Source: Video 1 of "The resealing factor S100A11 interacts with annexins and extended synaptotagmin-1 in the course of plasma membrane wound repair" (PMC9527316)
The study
The authors use a laser to rupture the plasma membrane of single cultured human endothelial cells and test what the calcium-binding protein S100A11 and its possible partners do in the response.

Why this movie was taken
It belongs to the basic test of S100A11 loss. The cells are EA.hy926 (a HUVEC-A549 fusion line) with S100A11 knocked out by CRISPR/Cas (clone 1), in buffer with 2.5 mM calcium. Companion movies show the same clone with EGTA instead of calcium, and wild-type cells. Single panel: FM4-64, a dye that cannot cross an intact membrane and fluoresces strongly when inserted into lipid membranes; it can enter through a rupture and label internal membranes. It is shown in a fire-type colour scale, from dark purple (low) to yellow-white (high). The white triangle marks the wound site at the cell's lateral edge. Confocal imaging, 1.89 s per frame, 120 frames; the printed clock (min:s) runs from -00:02 to 03:43, with wounding at 0. Scale bar probably 10 µm, as in the matching figure.

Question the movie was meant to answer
After a laser wound in a cell lacking S100A11, with calcium present, how does FM4-64 signal behave over time and where in the cell?

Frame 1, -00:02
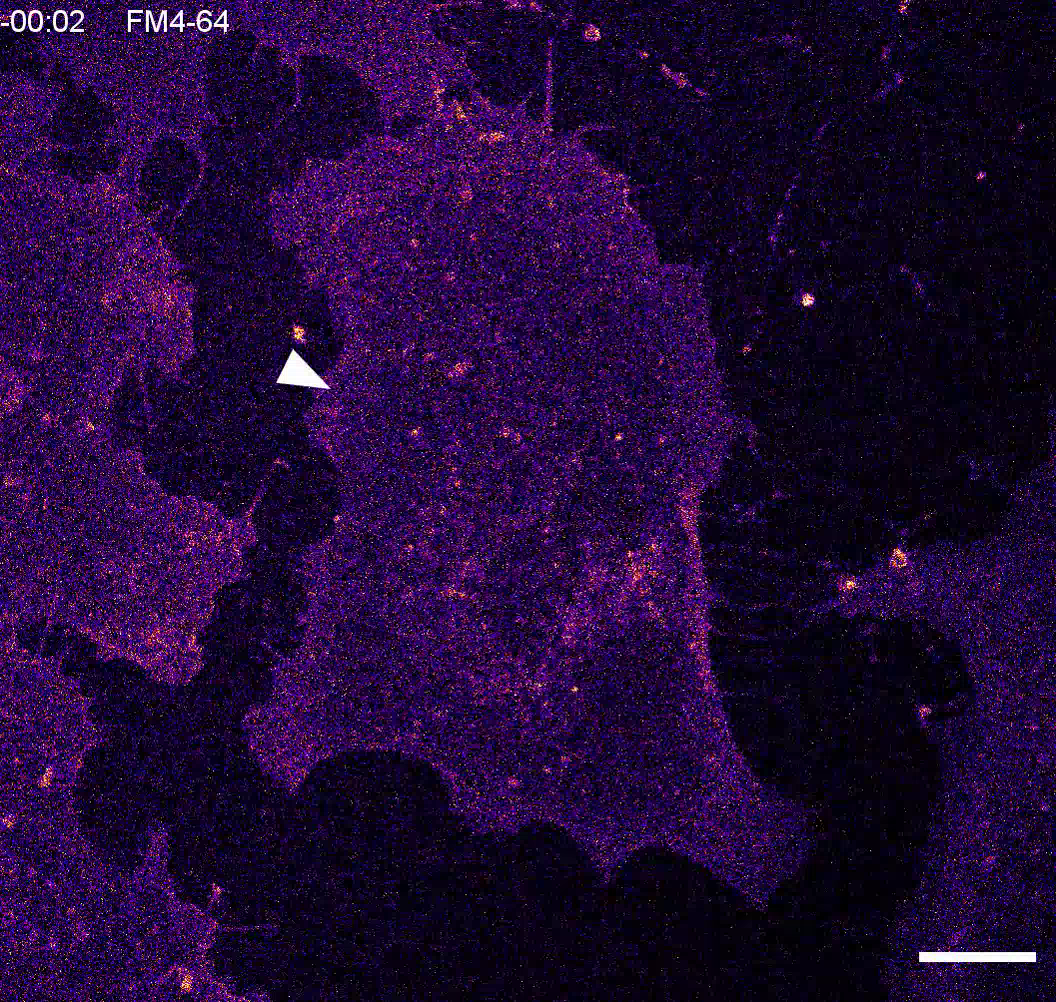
The plasma membrane of this endothelial cell separates 2.5 mM calcium outside from a cytosol normally kept near 100 nM. When that barrier tears, calcium rushing in is both the threat and the repair signal. In other cells it drives annexins onto exposed acidic phospholipids, triggers vesicle exocytosis and fusion, and remodels cortical actin until the hole closes. S100A11 binds calcium and, as a dimer, can bridge annexins such as A1 or A2 and so perhaps link membranes at the wound. This clone lacks it, so the test is whether calcium-driven resealing still works. FM4-64 serves as the leak gauge: while the hole is open, the dye can reach the abundant internal membranes and light them up, and a plateau would suggest closure.

Two seconds before wounding, the cell is intact. It carries only a dim, fairly even label, as expected for dye confined to the surface membrane, with no bright internal network and no focus at the marked edge. Scattered puncta and a slightly brighter patch deeper in the cell are probably endocytosed dye. The cell is spread thin, with concave margins between anchored corners and fine retraction fibres on the side away from the wound site. Its neighbours are similarly dim and can serve as unwounded controls.

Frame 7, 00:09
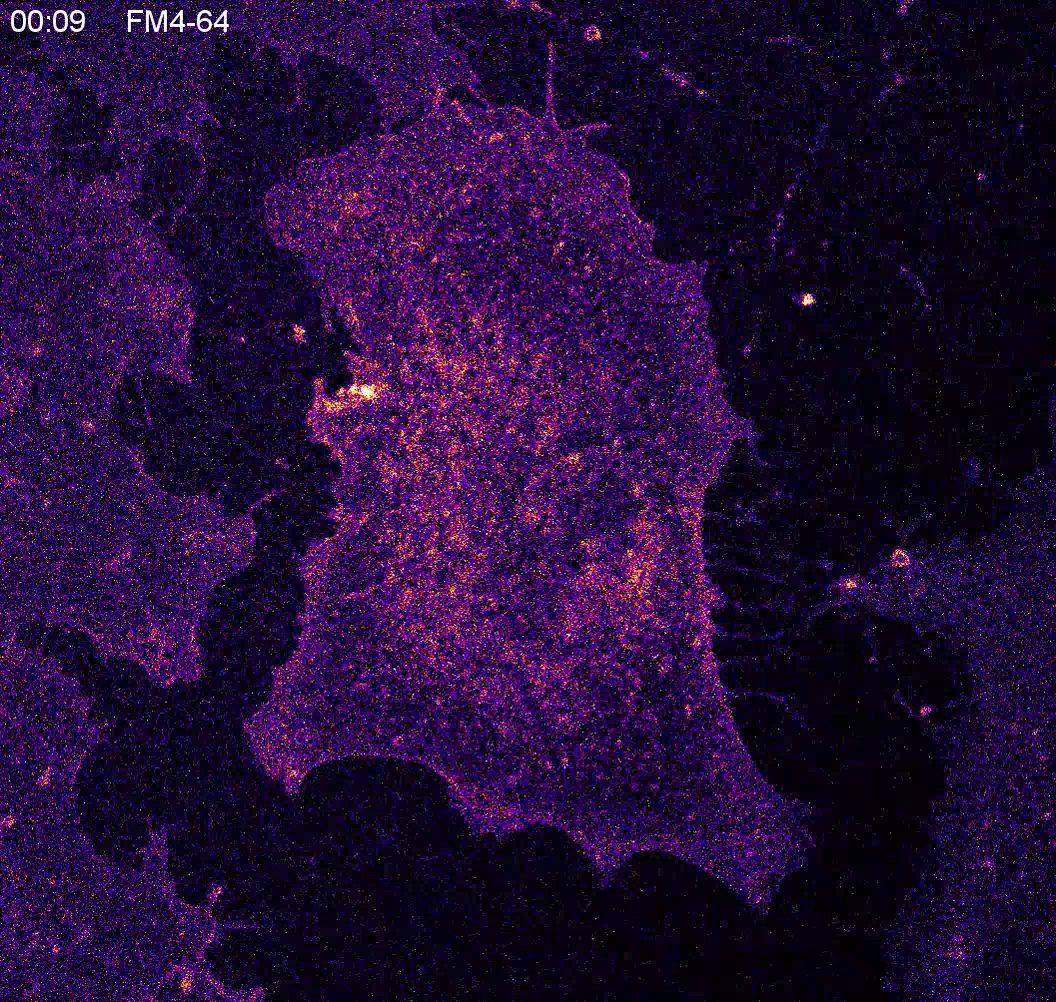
The membrane barrier has failed, and FM4-64 is entering the S100A11-null cell faster than the cell can close the hole. By 00:01 the cell edge has torn back into a notch, and by 00:03 a very bright membrane focus sits at its inner end and persists. It could be vesicles and folded membrane gathering as a calcium-triggered patch, or just laser-damaged membrane exposed to the most dye; FM4-64 alone cannot separate these.

From 00:03, internal membranes brighten first and most near the wound, but label is already rising at the opposite side, about 30 µm away, by 00:03–00:05. At 00:07 the gain within about 10 µm of the wound is still roughly twice that on the far side. The grainy texture suggests ER and other organelles. A graded front that crosses the cell in about five seconds fits diffusion from a point source, partly held back by binding to membranes, whereas endocytosis would probably be slower and start all around the surface. The neighbours stay dim, so the rise reports leakage through this wound. Calcium presumably enters the same way, but there is no plateau yet to suggest sealing.

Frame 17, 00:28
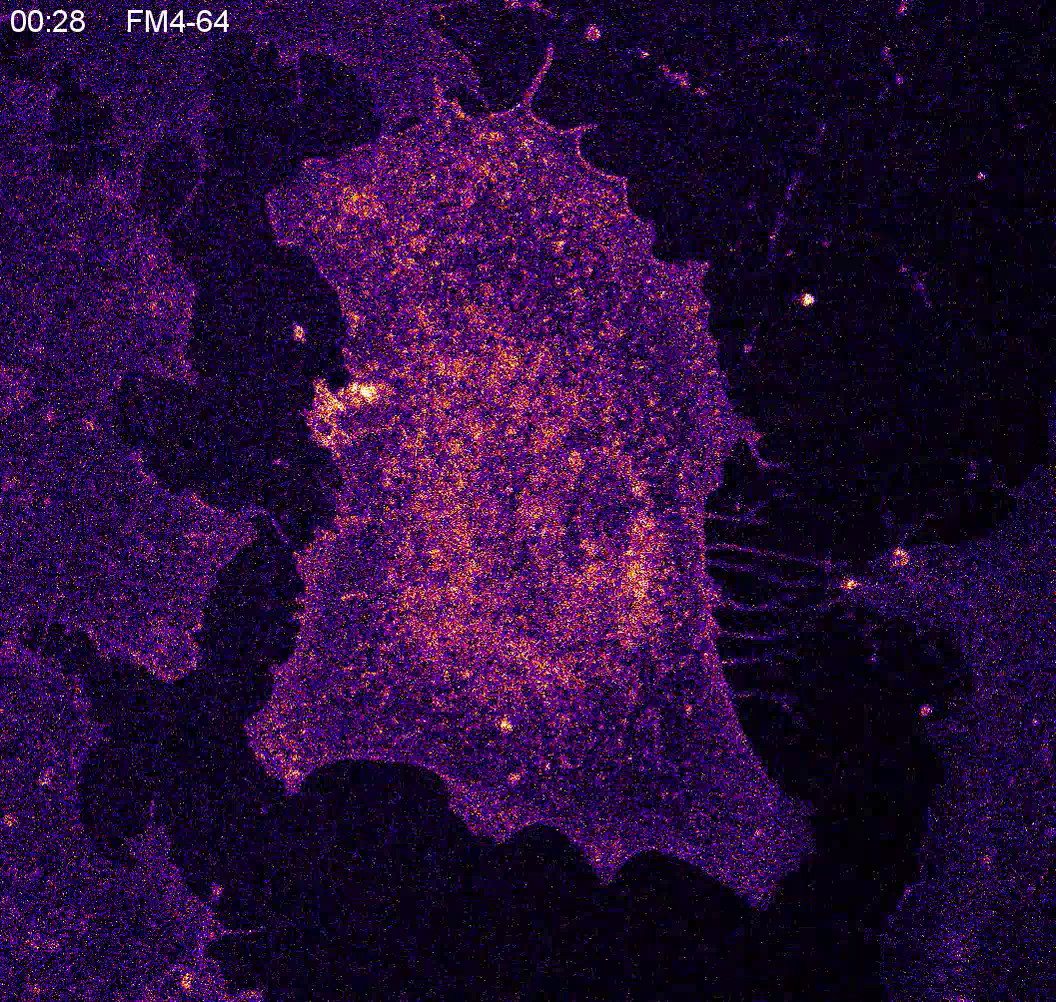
The wounded cell keeps loading its internal membranes, but the label is now set less by distance from the wound and more by where membrane is abundant. The thick central cytoplasm brightens gradually through 00:28, including the far-side patch, while the thin periphery stays dimmer, as expected for dye binding dense ER and other organelles. The rate of rise in the centre is now less than half that of the first seconds. Partial sealing could do this, but so could membranes approaching saturation, and there is no plateau.

At the wound, the focus persists and bright membrane spreads along the adjoining edge by 00:13, outlining a small lobe. The ragged margin beside it smooths by about 00:15, perhaps from cortical tension or membrane rejoining; neither proves closure without S100A11.

Away from the wound, one corner at the end of the cell nearer the wound draws in by about 2–3 µm between 00:07 and 00:28, leaving concave edges between fixed points. Calcium-activated myosin could pull it in, though lost adhesion could too. The rest of the far outline stays in place, so this is a local retraction. The retraction fibres keep their positions and simply brighten, probably as dye reaches the inner face of their membrane. The neighbour facing the wound touches the injured cell's edge with a thin process at about 00:26, yet stays dim.

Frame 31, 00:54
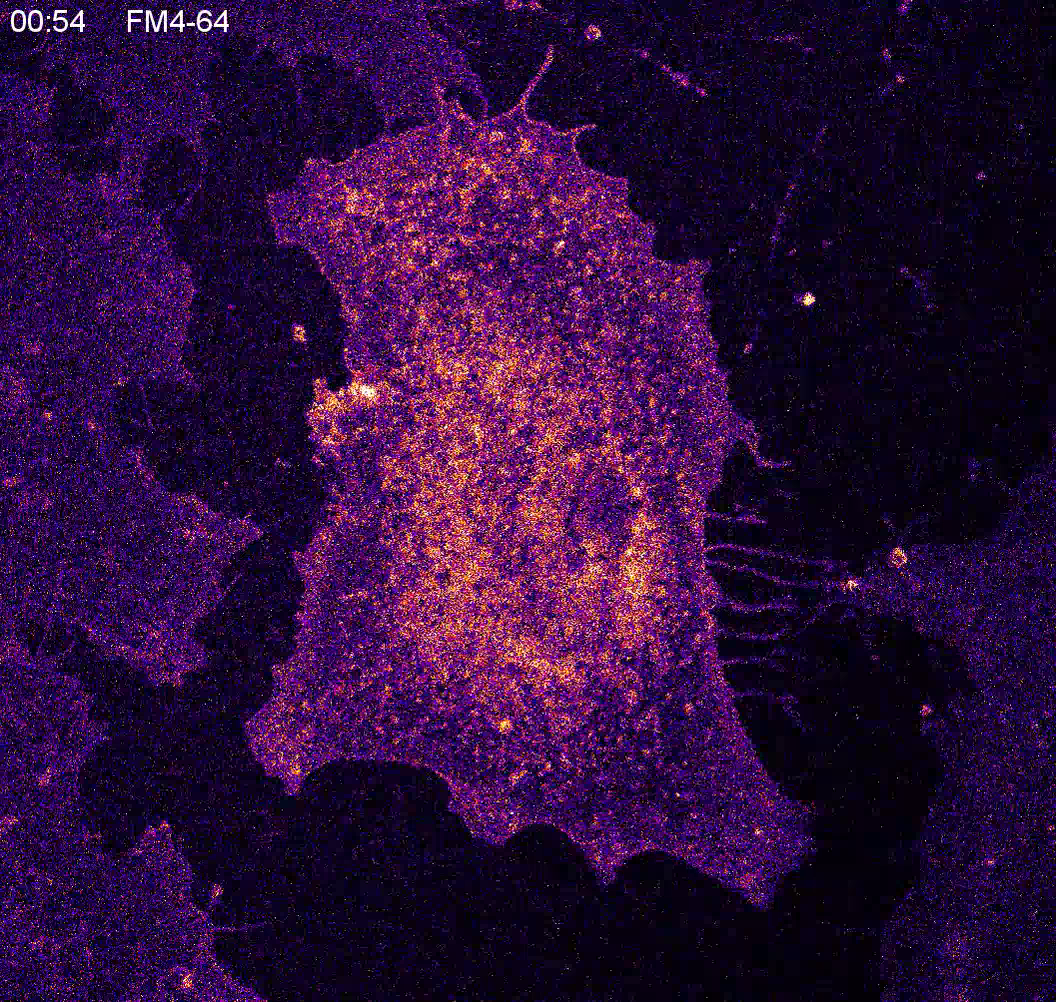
The S100A11-null cell is still accumulating FM4-64 almost a minute after wounding, so there is no sign yet of the plateau that would mark resealing. The rise is slow and steady, about a quarter more in the thick central cytoplasm since 00:28, and now also seen in puncta toward the end of the cell farthest along from the wound. Dye that has already entered should bind membrane quickly, so a continuing rise probably means a residual leak. Wound-stimulated endocytosis could add to it, but the neighbours stay dim, so ordinary uptake cannot explain it.

A small oval beside the bright far-side patch stands out as it stays dim, probably a membrane-poor region such as part of the nucleus or a vacuole.

At the wound, the bright focus and its lobe persist without clearly growing or being shed. Membrane has gathered there, but that does not show a sealed hole. The cell outline barely moves: the corner that drew in stays in, and the other anchored corners and retraction fibres hold.

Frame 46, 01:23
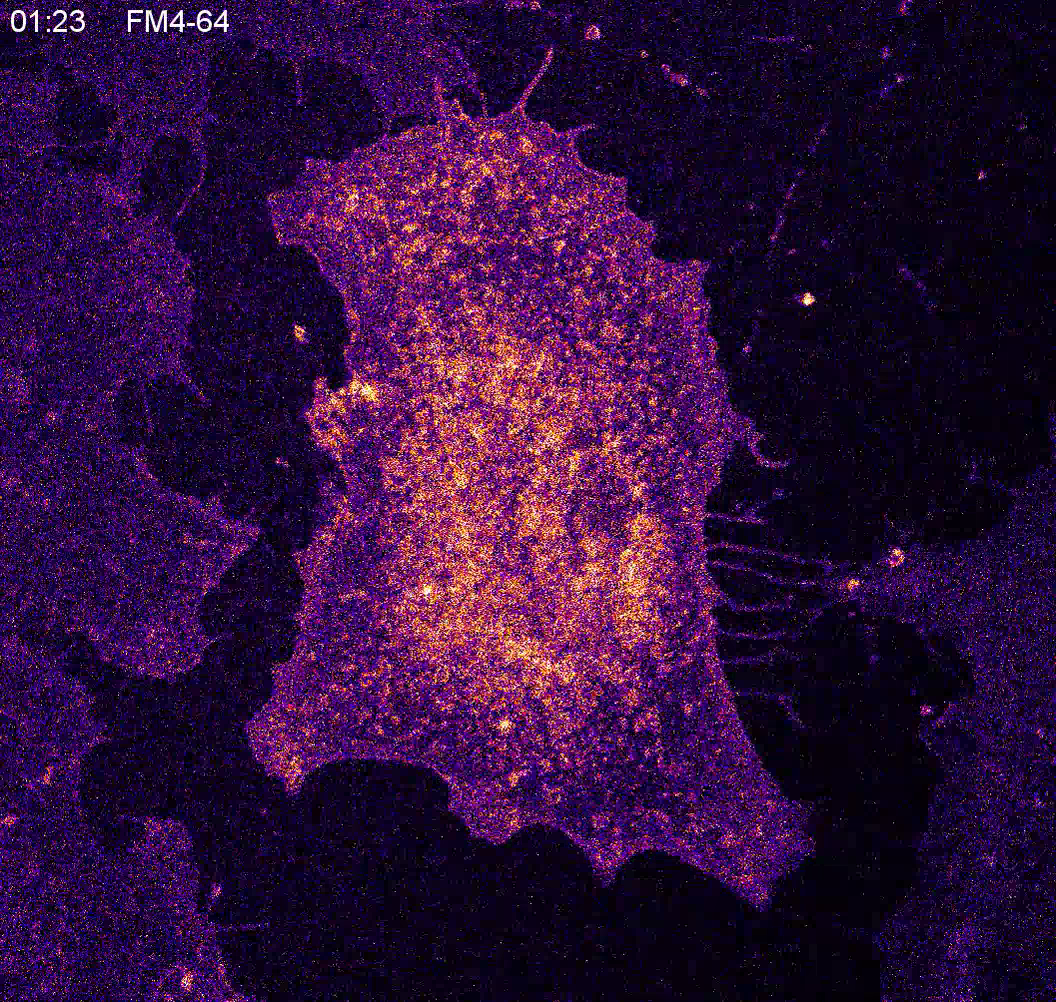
The S100A11-null cell is still loading FM4-64 well past one minute. The gain has slowed to about two-thirds of the previous half minute, but it remains clear and widespread: the central cytoplasm, the far-side patch and the thin cytoplasm at both ends all gain roughly a tenth or more. The neighbours do not brighten with it, so a residual leak remains the likeliest source. Dye redistributing from the cell surface or wound membrane into internal organelles could contribute, and would not need an open hole. The slowing alone cannot separate partial sealing from membranes nearing saturation.

A compact punctum appears in the central cytoplasm on the wounded side by about 01:07 and then persists. It is probably an endosome or lysosome that has gathered dye or moved into focus. In the thin cytoplasm near the scalloped margin, a few bodies about 1 µm across start to look ring-like by about 01:20, so dye probably coats their outer membrane.

The membrane focus and lobe at the wound stay attached but do not grow, and the focus looks slightly less intense by 01:23. Membrane is therefore no longer visibly accumulating there, though this does not establish closure. The anchored outline and retraction fibres hold, so the cell shows no gross swelling or collapse despite the injury.

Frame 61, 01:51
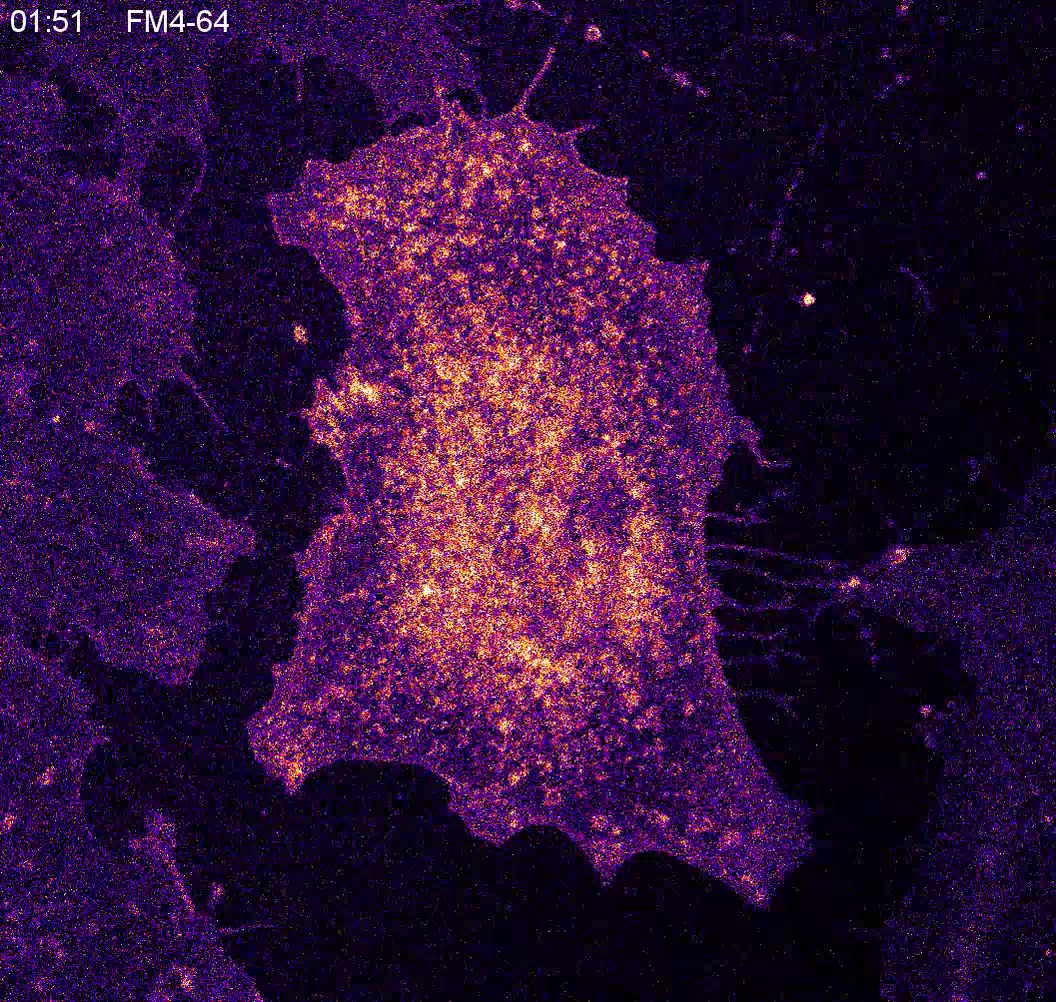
The S100A11-null cell's internal membranes are changing in pattern while total label keeps rising more slowly. The grainy FM4-64 signal resolves gradually into separate puncta, clearest in the thinner cytoplasm toward both ends. The gaps between them hold their level as the puncta gain, so contrast rises without the gaps being drained. The dye may simply be concentrating in the most membrane-rich organelles. Alternatively, ER or mitochondria may be breaking into rounded pieces, as happens in other cells under calcium overload. Without organelle markers, this movie cannot tell which.

The thick central cytoplasm gains about 6% while the neighbours stay dim. The slow rise therefore continues nearly two minutes after wounding, still without a plateau. A small residual leak remains plausible, and so does slow redistribution of dye from the cell surface.

At the wound, the membrane focus and lobe persist almost unchanged, so the slight dimming noted earlier was probably within fluctuation. At the mouth of the notch, a faint fan of membrane just begins to edge outward by about 01:50. The stable outline and retraction fibres show that adhesion is holding.

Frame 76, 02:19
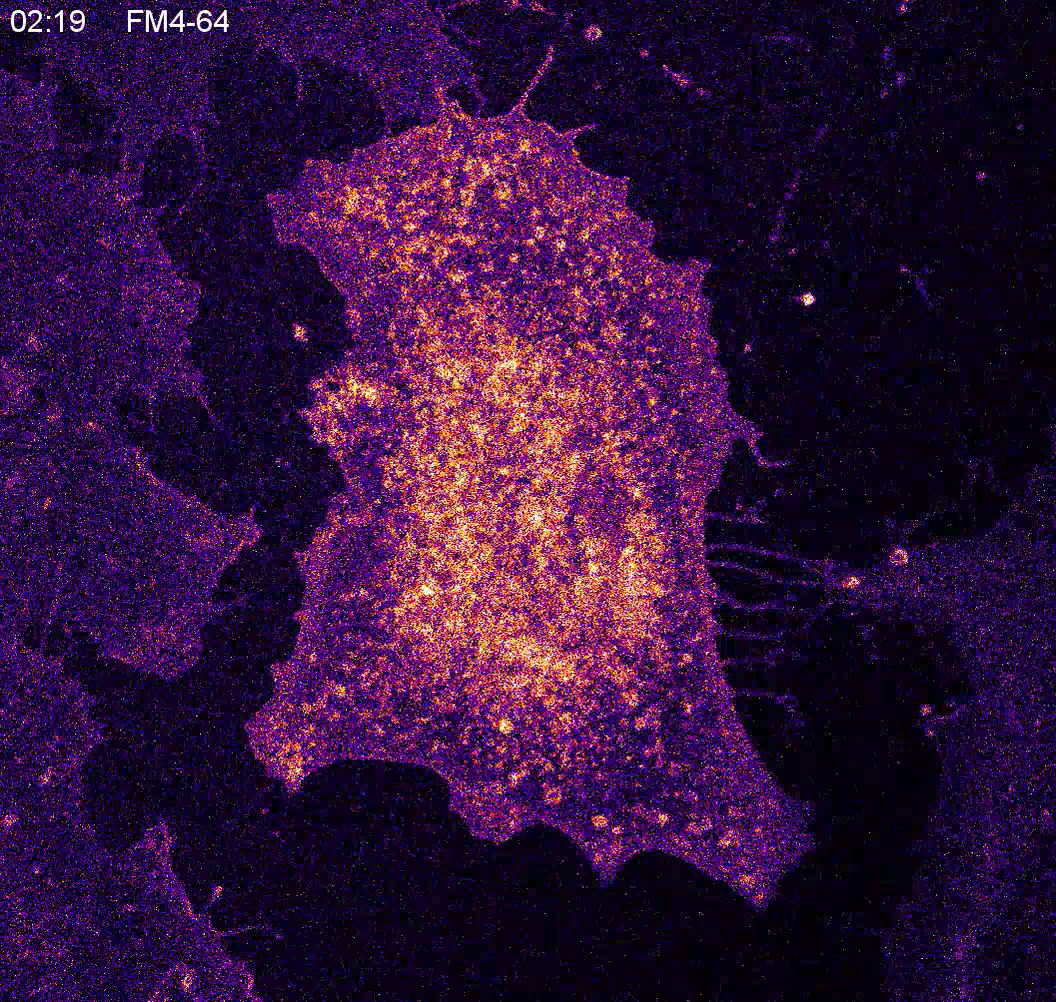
The S100A11-null cell is still not at a plateau. Over these 28 seconds its central cytoplasm gains another 6%, as much as in the previous interval and well beyond frame-to-frame flicker, and both ends gain too, while the neighbours stay dim. A residual leak or dye moving in from the cell surface would explain this; saturated membranes would not keep rising.

The organelle pattern continues to sharpen. Puncta in the thin cytoplasm at both ends stand out as separate rounded bodies, and several near the scalloped margin are ring-like. They could be dye-rimmed endosomes or swollen, rounded mitochondria, the latter probably reflecting the earlier calcium load.

At the wound, the membrane focus has gradually lost a little of its compact peak, and its label looks more evenly shared with the grainy lobe. A thin flap of membrane now extends outward over the notch opened by the laser, so the remaining notch shows as a small dark pocket between flap and lobe. The flap probably comes from actin-driven protrusion or from slack membrane unfolding. The lobe stays attached, and the anchored outline holds without swelling or collapse.

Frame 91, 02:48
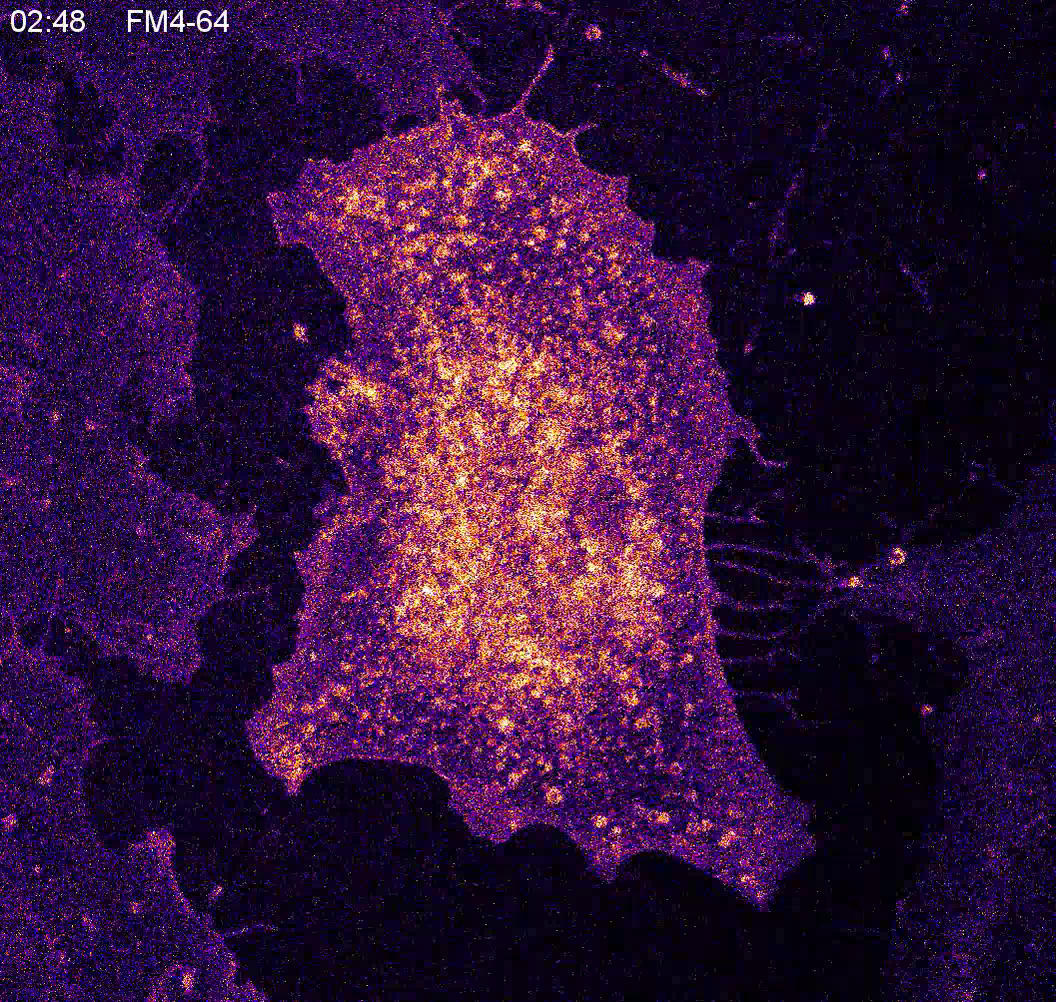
The S100A11-null cell keeps gaining FM4-64, but more slowly. The central cytoplasm rises by about 3% in this half minute, roughly half the previous gain, while the neighbours stay dim. The curve is bending toward a plateau without reaching one; a shrinking leak, or membranes approaching saturation, would look the same.

Its internal membranes keep sorting into discrete bodies. The thin cytoplasm at both ends shows rounder puncta, and several near the scalloped margin stay ring-like, so dye probably lies in their limiting membranes. That fits endosomes or lysosomes, but swollen mitochondria are not excluded.

At the wound, the grainy lobe stays attached, with its brightest membrane along the inner side, and none is shed. The flap over the notch keeps lengthening, now about 1 µm beyond its starting edge, with ribs running along it. The wound margin is therefore still being remodelled, probably by actin pushing the membrane out, whether or not the hole is sealed. The neighbour facing the wound slightly reshapes its thin edge yet stays dim, which suggests ordinary motility and supports its use as an unwounded control.

